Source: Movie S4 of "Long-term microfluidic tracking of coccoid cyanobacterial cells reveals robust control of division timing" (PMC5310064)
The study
The authors culture the coccoid, photosynthetic cyanobacterium Synechocystis sp. PCC6803 in a PDMS microfluidic chip with computer-switched LED lighting. They track single cells and their descendants over days to study growth, division and cell-size control.

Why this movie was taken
It follows one cell from the light-dark experiment, in which the LEDs were switched on and off every 12 h for about 3 days. Cultures were not entrained beforehand. It is a single cropped panel of transmitted-light (bright-field) images at 20× magnification, with no fluorescent marker; cells look dark on grey. A red label, "Light" in the first and last frames, appears to give the illumination state. Images in dark periods were taken with brief, low-intensity light exposures (16 ms), so frame brightness need not show the LED state. The experiment was imaged every 10 min; that each movie frame is one such time point is likely but not stated. No clock or scale bar is visible in the frames seen; cells of this species are typically 1–2 µm.

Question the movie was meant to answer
How do the size, shape and division of a single cell behave over time as illumination is switched on and off?

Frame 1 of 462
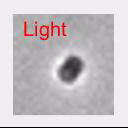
This single Synechocystis cell lives on light: its thylakoid membranes, carrying chlorophyll and phycobilisomes, turn photons into ATP and reducing power, which fix CO2 into new cell mass and a glycogen reserve. In darkness that supply stops, and other work shows that the cell falls back on respiring glycogen, with biosynthesis largely curtailed. A coccoid cell divides by lengthening along one axis, then an FtsZ ring at mid-cell directs envelope ingrowth until two rounded daughters part. Switching the LEDs every 12 h therefore asks whether growth and constriction follow the energy supply, and whether a cell caught mid-cycle by darkness pauses or completes its division. A circadian clock could also gate division, but this culture was not entrained.

The cell starts in the light, according to the label, and already appears well into its cycle: it is clearly longer than wide, with a shallow indentation on each flank near the middle, so it has probably begun to constrict. The two halves remain broadly joined, with no visible cleft between them. Absorption by pigments and refraction at the cell's edge probably both contribute to its dark body, so darkness alone cannot measure pigment content. One still image cannot show whether the cell is growing.

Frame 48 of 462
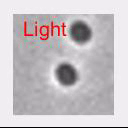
In the light, the mother completes its division almost at once: the two rounded daughters are distinct by frame 4 and move a full cell diameter apart by frame 9, along her former long axis. This alignment argues against a stray cell having drifted in and supports the earlier reading that constriction had begun. FtsZ-guided ingrowth has presumably finished and envelope cleavage has freed the daughters. Just before parting, the pair lengthens by about a tenth in three frames, too fast for growth, so it probably lay tilted and tipped flat. The quick parting resembles the one the authors show for other sister cells under constant light; a slower creep then continues. Type IV pilus twitching, known in this species, or gentle flow could separate them; these images cannot tell which.

Both daughters then enlarge, each gaining roughly a third in projected area or more by frame 48, as expected if photosynthesis is paying for new membrane, wall and protein. Each is born slightly oval, flattened on its new pole. The lower one lies almost perpendicular to its mother's axis at birth, but as it elongates its axis swings to about 60 degrees from it. The upper one grows as much but stays rounder. That broadly fits the turned successive division planes described for Synechocystis, though rolling could contribute. Neither daughter shows a waist, so they are probably in the growth phase before visible constriction.

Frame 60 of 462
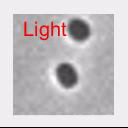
Still in the light, the lower daughter keeps putting new mass mainly into length. It lengthens by roughly a tenth while its width barely changes, and its oval outline becomes clearer without shifting axis. Such directional growth suggests that it inserts new envelope preferentially around its middle, perhaps where FtsZ is already assembling for the next division, though a bright-field outline cannot show the ring. Its flanks remain smooth, so it has not visibly begun to constrict.

The upper sister stays rounder but also grows, gaining about 7% in length and 8% in projected area, somewhat less than the lower cell. The sisters may have begun to differ in growth or cycle progress despite sharing a birth time and light supply, but the upper cell could also be elongating partly along the viewing axis, which would hide its length in this projection. The gap between the two centres still widens by about a tenth of a cell length, so the rapid separation after birth has given way to a slow creep rather than stopped. Weak pilus activity or gentle flow could drive it.

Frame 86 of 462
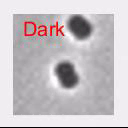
The lower daughter moves from elongation into division just before its light supply ends. It lengthens by about another tenth, and by frames 73-77 one flank flattens and dents near mid-cell. Growth then stops abruptly, at about frame 77. The label changes to Dark only at frame 82, but both cells turn darker and more uniform at frame 78, so the imaging light changed there and the label may trail the real switch by about four frames. If so, elongation stops almost as soon as photosynthesis does.

By frame 86 the waist is plainer, still deeper on one side. FtsZ-guided septal ingrowth has therefore probably begun and may continue briefly, paid for by leftover ATP or respired glycogen. The change of imaging light could also sharpen the notch, so a short continuation of constriction is not established.

The upper sister also becomes distinctly oval, before darkness, with an axis roughly parallel to the lower cell's but no clear waist. It was lagging rather than failing to grow, so darkness catches the sisters at different cycle stages: one constricting, the other apparently still before visible constriction.

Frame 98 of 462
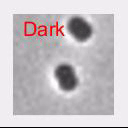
Darkness now appears to hold both sisters where it caught them. The lower cell keeps essentially the same length and width across these 12 frames, whereas over an equal span in the light (frames 48-60) it lengthened by about a tenth. Without photosynthetic ATP and NADPH, the cells probably respire glycogen for maintenance and make few of the lipids, proteins and peptidoglycan precursors that growth requires.

The lower cell's division also shows no net progress: its shallow waist persists, but the notch varies in depth and in which flank looks deeper, with no steady trend. The plainer waist at frame 86 is therefore weak evidence for continued ingrowth in the dark. Its septum has probably stalled, since ingrowth needs new wall and membrane; very slow constriction could still escape this resolution.

The upper sister stays oval and unconstricted, so the pause appears to span both cycle stages. The late shift of both cells together is probably drift rather than motility.

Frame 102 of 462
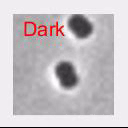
Both sisters remain paused in the dark. Over these four frames the lower cell neither lengthens nor deepens its waist, and its halves stay broadly joined, so the septum still looks stalled rather than slowly closing. The upper sister keeps its oval size and axis; one flank looks straighter in some frames and rounder in others, which is too inconsistent to count as the start of constriction. The stalled lower cell has not slipped back to a smooth oval either. The wall already laid down at its waist probably holds that shape while respiration covers maintenance, although four frames are too few to exclude very slow growth.

The two cells jump together, back and forth, while their spacing and orientations stay nearly constant. That makes independent pilus-driven movement unlikely, and stage or crop repositioning now explains the shared shift better than the drift suggested at frame 98.

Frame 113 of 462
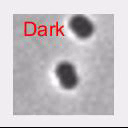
Both sisters stay arrested as the dark period goes on, and the longer record strengthens that reading. Over these 11 frames the lower cell keeps its length and its shallow waist, whereas in the light it gained about a tenth in length over a similar span. The notch still alternates slightly in sharpness without trending deeper, and the two halves remain broadly joined. Together with the static outlines since frame 86, this makes slow dark-period constriction less likely, though changes below the image resolution would still be missed.

The upper sister also holds its oval size and axis without a waist. Neither cell shrinks or fades, so the pause does not look like collapse or lysis. Respiration of stored glycogen is probably covering maintenance, including the ion gradients that support turgor, without financing net envelope growth. Bright-field cannot show whether FtsZ remains assembled at the stalled waist.

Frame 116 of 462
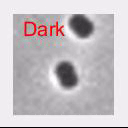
Both sisters remain arrested in the dark, at the same cycle stages as before. The lower cell neither lengthens nor closes its shallow waist, so septal wall synthesis is probably still stalled for want of energy and precursors. The upper sister keeps its oval size and axis. One of its flanks looks straighter, with a hint of a dent by frame 116, but similar flattening has come and gone in earlier dark frames, so it does not yet show that this cell has begun to constrict.

The sisters shift together and return almost exactly to their starting places while their spacing holds, which again fits repositioning of the view rather than pilus-driven movement. They have now spent 35 frames under the Dark label, far longer than the 12 or so frames in which the lower cell grew by a tenth in the light, with no sign of lysis. Whether they can resume growth will be tested only when light returns.

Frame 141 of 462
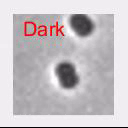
Both sisters stay arrested through this longer stretch of darkness, so the pause now looks sustained. The lower cell gains no length over 25 frames, about twice the span in which it grew by a tenth in the light. Its waist looks smoother at frame 129 and sharper on one flank at frames 133 and 141, but such fluctuation, probably partly focus, does not show septal ingrowth resuming. The halves remain broadly joined.

The upper sister's hint of a dent at frame 116 does not develop into a waist, so that cell probably remains before visible constriction. Its far end is clipped by the crop, so its full length cannot be followed. Although neither cell grows, the sister creeps a further 6% or so of a cell length away, so movement, active or passive, does not stop with growth.

The cells have been dark for about 60 frames. Their intact, dark bodies suggest that reserves, probably glycogen, still cover maintenance. In Synechococcus, respiration restores ATP to 80-90% of its light level within minutes of darkness and transcription is shut down actively (PMC4494158), while the alarmone ppGpp accumulates (PMC10749895). The arrest may therefore be active repression of biosynthesis as well as shortage of carbon and reductant; outlines alone cannot separate them.

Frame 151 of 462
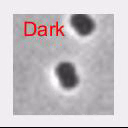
Both sisters remain arrested as darkness continues. The lower cell's outline differs between frames 141 and 151 by no more than neighbouring frames differ from each other, so it shows no resolvable growth. Its shallow waist stays open, with the halves still broadly joined. The upper sister's visible part also keeps its oval outline without developing a waist, while it continues to edge slowly away.

The cells have now spent 70 frames under the Dark label. The lower cell has held a partly constricted shape throughout, neither dividing nor rounding up. Its septal wall is probably stable without continued synthesis, while respiration covers maintenance. The absence of growth matches single-cell work on Synechococcus, which also shows no visible growth or division in the dark (PMC6275512). A slow internal change, such as clock-driven gene expression, would be invisible here. The return of light should test whether the arrest is reversible.

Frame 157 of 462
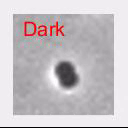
The lower cell stays arrested in the dark, but it loses its neighbour: the upper sister is present through frame 156 and gone at 157. The lower cell keeps its place and orientation, so the repositioning that explained earlier joint shifts does not explain this. The sister had been creeping away all night, and over frames 151-156 it moves about as far as in the previous 30 frames, so its hold on the surface was probably loosening. It then detached and was carried off by flow, or crawled out of view on type IV pili. The authors' companion movie shows far more cell movement in darkness than in light, which makes an active or motility-linked departure plausible but does not prove it here. Lysis is less likely, since the sister was dark and intact one frame earlier and leaves no visible ghost. When wholly in view at frame 152, it was still oval without a clear waist.

The lower cell gains no length, and its notch, sharper on one flank at 157, stays within the earlier fluctuation; its septum still appears stalled. Recovery in light remains untested.

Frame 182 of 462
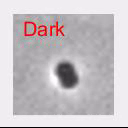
The remaining cell stays arrested in continued darkness and neither completes its division nor abandons it. Over these 25 frames its length and width show no net change, and its mid-cell notch looks sharper at frames 169 and 174 and softer at 178 without trending deeper. The two halves remain broadly joined, so septal wall synthesis has probably not restarted. The body remains dark and intact, consistent with respired reserves still covering maintenance.

The cell also keeps its place and axis after its sister's departure, so it is probably still held to the surface, by pili or other adhesive contacts, although the panel may itself be centred on it. The sister does not return to view.

About 100 frames have now passed under the Dark label. That would be about 17 h at 10 min per frame, longer than the planned 12 h night, so either the frames are closer together or the label or schedule differs from the description. Growth on return to light remains untested.

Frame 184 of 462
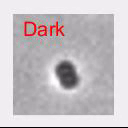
The cell still shows the shape it has held through the night, and nothing over these two frames shows that division has restarted. Its outline looks slightly larger from frame 183, but a gain of several percent in a frame or two would outpace its growth in the light, when it needed about 12 frames to lengthen by a tenth. The body pales at the same moment, the reverse of the darkening at frame 78 that came about four frames before the Dark label. The imaging light has therefore probably changed, and daylight may already be returning although the label still reads Dark. The waist keeps its depth and the halves remain broadly joined.

By frame 184, each half shows a paler centre, with a darker band between them at the waist. This probably reflects two rounded lobes each bending light like a small lens, which fits a cell already shaped into two future daughters. The band could lie where a partial septum and folded thylakoids sit, but bright-field cannot show that, and it is no evidence of a closed septum.

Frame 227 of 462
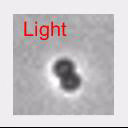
The arrest proves reversible: once light returns, the cell resumes both growth and the division it had held partly finished through the night. The label changes at frame 187, a few frames after the cell's paling. Lengthening is resolvable within about 10 frames and continues steadily, so any lag before growth is short. The waist follows a little later: from about frame 198 one flank indents more deeply, the opposite flank follows by frames 213-220, and by 227 the cell is a figure-eight about 20-25% longer than during the night. Photosynthetic ATP and NADPH are probably again paying for septal wall and membrane, guided by FtsZ that either persisted or reassembled at the same site. Growth leading constriction suggests that new envelope is first added to length, with septal ingrowth taking longer to show.

The rounded halves still meet across a dark neck, so separation is not yet visible; a septum could already have closed inside it.

The Dark label lasted 105 frames, so a 12 h night would mean just under 7 min per frame, whereas 10 min frames would make it about 17.5 h; the movie shows no clock to decide.

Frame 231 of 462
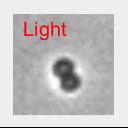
The cell is still finishing the division it resumed at dawn, but it has not yet released two daughters. Over these four frames the centres of its two lobes move slightly apart and its overall length rises by only about 1-3%. That is about the pace of growth since light returned, and the direction expected if light-powered wall synthesis is rounding each half into a new pole; edge blur could hide or exaggerate so small a step.

The neck remains dark and continuous, looking broader at frame 229 and narrower again by 231, with no steady closure. The daughters may already be separate compartments behind a complete septum, still held together by shared wall and outer envelope that hydrolases must split; bright-field cannot tell. The upper lobe is slightly the larger, by about a tenth in projected area, so division is nearly but not exactly symmetric. The lobes shift as one unit without changing axis, which fits repositioning of the view and a pair that is still attached.

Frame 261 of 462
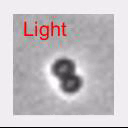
In renewed light, the two future daughters keep growing while still joined, so they add mass before they physically part. The pair gains about 17% in projected area between frames 231 and 261, and both lobes share in it: each becomes visibly broader, the lower one proportionally at least as much as the upper. Photosynthesis is probably paying for envelope growth around each lobe, no longer only at the septum. Overall length rises by about 8% and approaches a plateau by frame 261. The upper lobe stays the larger of the two. Broadening across the pair's axis could be the start of elongation for a next division turned from this one, as described for Synechocystis, but it is also what rounding up would give, and neither lobe shows a waist.

The lobe centres edge apart, yet the dark neck persists without steady narrowing or a bright gap. A closed septum with unsplit shared wall or outer envelope would fit growth of two rounded, attached daughters, but bright-field cannot confirm it.

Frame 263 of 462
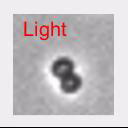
The two daughters remain joined in the light, with no resolvable growth or progress in separation over these two frames. Both lobes keep their widths within the flicker between frames, their centres move no further apart, and the dark neck stays continuous without a bright gap. That is expected over so short a span: at its recent pace the pair would gain only about 1% in projected area, so photosynthetic growth may well be continuing below what these images resolve. The pair shifts and returns as one unit with its axis unchanged, which again fits repositioning of the view.

The upper lobe's pale centre looks drawn out across the pair's axis, agreeing with its broader shape, but focus also affects this lens-like pattern, so it adds little evidence for a turned next division.

If the light period lasts about as many frames as the Dark label did, the pair has used roughly three-quarters of it without visibly separating.

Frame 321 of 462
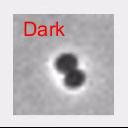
The two daughters enter a second night still joined, so the division resumed at dawn ran through a whole light period without physical separation. The label switches to Dark at frame 296, 109 frames after it turned to Light, so day and night last about equally long.

Growth slows well before that. Up to about frame 265 the pair enlarged steadily, but from there to the late 280s it gains only about 3% in projected area, while the light is still on. Joined sisters in the authors' constant-light movie keep enlarging up to separation, so being joined is not in itself a reason to stop; nutrient or light limitation, a clock effect or growth along the viewing axis are possible. Darkness then adds energy shortage, and the pair shows no further growth. The upper lobe keeps its slightly greater width, with no waist.

The neck narrows a little in the late light and looks sharper still after the switch, but no gap opens. The bodies darken and the pale centres fade from about frame 292, again about four frames before the label, so the sharper neck after that point is probably partly an effect of the imaging light and the loss of pale centres is no measure of glycogen or pigment.

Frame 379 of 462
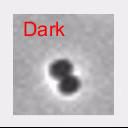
The joined daughters stay arrested through most of this second night, much as the parent cell did in the first, but now held at a later stage of division. Over these 58 frames neither daughter gains size beyond the flicker between frames, whereas earlier in the day the pair gained about 17% in projected area in 30 frames. Without photosynthesis, respired reserves are probably covering maintenance but not net envelope growth. Because growth slowed before the lights went off, darkness may be prolonging a pause that had already begun.

The neck stays dark and continuous at a constant width and the pair keeps its axis, so hydrolases have not visibly split whatever wall or outer envelope joins the daughters. The upper daughter remains slightly larger and oval across that axis, most clearly at frames 331, 340 and 379, so a turned next division remains possible, though it shows no waist. At just over 80 dark frames, dawn should be near.

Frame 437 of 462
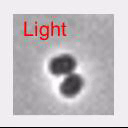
The second dawn restarts both halted processes: the joined daughters grow again, and their connection largely comes apart. They hold size and neck through the remaining darkness. The label turns to Light at frame 404, and slow enlargement is already apparent within about 10 frames. The neck thins by 418, a cleft opens from one side by 427, and by 437 the daughters meet only at the other edge, as if hinged. The isolated frame 410 shows a different field and is no event in this pair. Photosynthetic energy probably fuels envelope growth whose rounding, together with hydrolases splitting the shared wall, peels the daughters apart; the last contact could be unsplit envelope or mere adhesion.

The upper daughter lengthens by roughly 10-15% across the pair's axis, and a shallow waist appears by 437, so it has probably begun its own division before fully leaving its sister. Its long axis lies about 80 degrees from the line joining the sisters, which supports a turned division plane. The lower daughter also lengthens, by roughly a tenth, and becomes oval at an oblique angle that pivoting may contribute to, but lags without a clear waist.

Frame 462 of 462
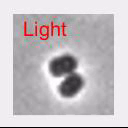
In the light, both joined daughters have moved on to their own next division before letting go of each other. The upper daughter lengthens by only about 5%, but its waist, faint on one flank at frame 437 and smoother at 445, indents on both flanks by frames 454-462. This suggests that its FtsZ-guided septum is now growing inward. The lower daughter catches up in shape, lengthening by slightly under a tenth along its oblique axis. Its flank facing the cleft flattens, without a clear waist, so it still lags.

The sisters still touch at one edge, and the hinge stops opening: their centres even come slightly closer and the contact looks a little broader than at 437, perhaps because both cells are growing against each other or because adhesion or unsplit envelope holds them. Both long axes lie strongly turned from the line joining the sisters, which strengthens the case for a rotated division plane, although pivoting may contribute in the lower cell.

The movie ends before either daughter divides. Across two nights, growth and constriction paused in darkness and resumed after light returned, but the slowing late in the second day shows that illumination was not the only control.

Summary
Synechocystis uses photosynthetic ATP and reductant to build cell mass and new envelope, and FtsZ-guided ingrowth splits the cell. In the first light period, the mother's two daughters part by frame 4. Both grow by about a third or more in projected area by frame 48, and one begins to constrict by frames 73-77. Growth stops at about frame 77, close to the switch to Dark (label at frame 82). Through that night, neither cell shows resolvable growth; the constricting cell keeps its shallow waist, while its sister creeps away and leaves view at frame 157. Light returns (label at 187) and growth resumes within about 10 frames. The waist deepens from about frame 198 and the cell is a figure-eight by 227, but its two lobes stay joined through that day and the second night (label 296 to 404). After the second dawn, a cleft opens by frame 427 and both lobes elongate along turned axes. One has a clear waist by frames 454-462, while the pair still touches at one edge. The complete phases span 105-109 frames. Phases of 12 h would mean just under 7 min per frame, and 10 min frames would mean phases near 18 h; no clock decides between them. The cells' appearance changes about four frames before most label changes, so the label may trail the real switch.

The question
The movie answers this partly. In darkness, size and shape hold, and a cell caught mid-constriction neither finishes nor reverses: its waist is similarly shallow at frames 102 and 157. After light returns, growth resumes with little delay and constriction becomes visible later, giving two joined lobes at frame 261; after the second dawn, the lobes separate further and elongate (frame 462). Two dark periods support a reversible arrest at different cycle stages, and single-cell work on Synechococcus also finds no visible growth or division in the dark (PMC6275512). However, growth also slowed in light, from about frame 265 until the second dusk, so illumination is not the only control. One lineage, an outline only a few resolution elements wide, and no septal marker leave very slow growth, septum closure time and any clock effect unresolved.

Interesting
1. The cell holds a partial constriction all night. Its septal wall may be stable without synthesis, or FtsZ may persist there. In Synechococcus, respiration largely restores ATP in the dark and transcription is repressed actively (PMC4494158), so the hold may be regulated and not only energy shortage. I am fairly sure of the hold, but not of the mechanism. FtsZ-fluorescent protein and a fluorescent D-amino acid, followed through dark and dawn, would distinguish these.

2. Growth slows well before the second darkness, and the lobes stay joined, whereas joined sisters in the authors' constant-light movie keep enlarging. This could reflect clock gating, nutrient or light limitation, or elongation hidden along the viewing axis. Confidence in the slowing is moderate, in any cause low, with one pair observed. Many lineages in constant light, with wild-type and kai mutants and three-dimensional imaging, would test it.

3. One daughter starts its next constriction while still touching its sister, with both axes turned, and the other lags. Septation and final separation may be uncoupled, with division planes alternating. I am confident of the overlap, moderately so of the rotation, since pivoting could contribute. A membrane dye or cytoplasmic photobleaching would test compartment closure; Min mutants and FtsZ imaging would test plane choice.

4. The sister keeps moving slowly while growth is arrested, speeds up over frames 151-156 and then vanishes in the dark. Detachment in flow or pilus-driven motility could explain it; the authors' companion movie shows more movement in darkness. Confidence in the cause is low. A pilus-less mutant under the same flow would separate these.

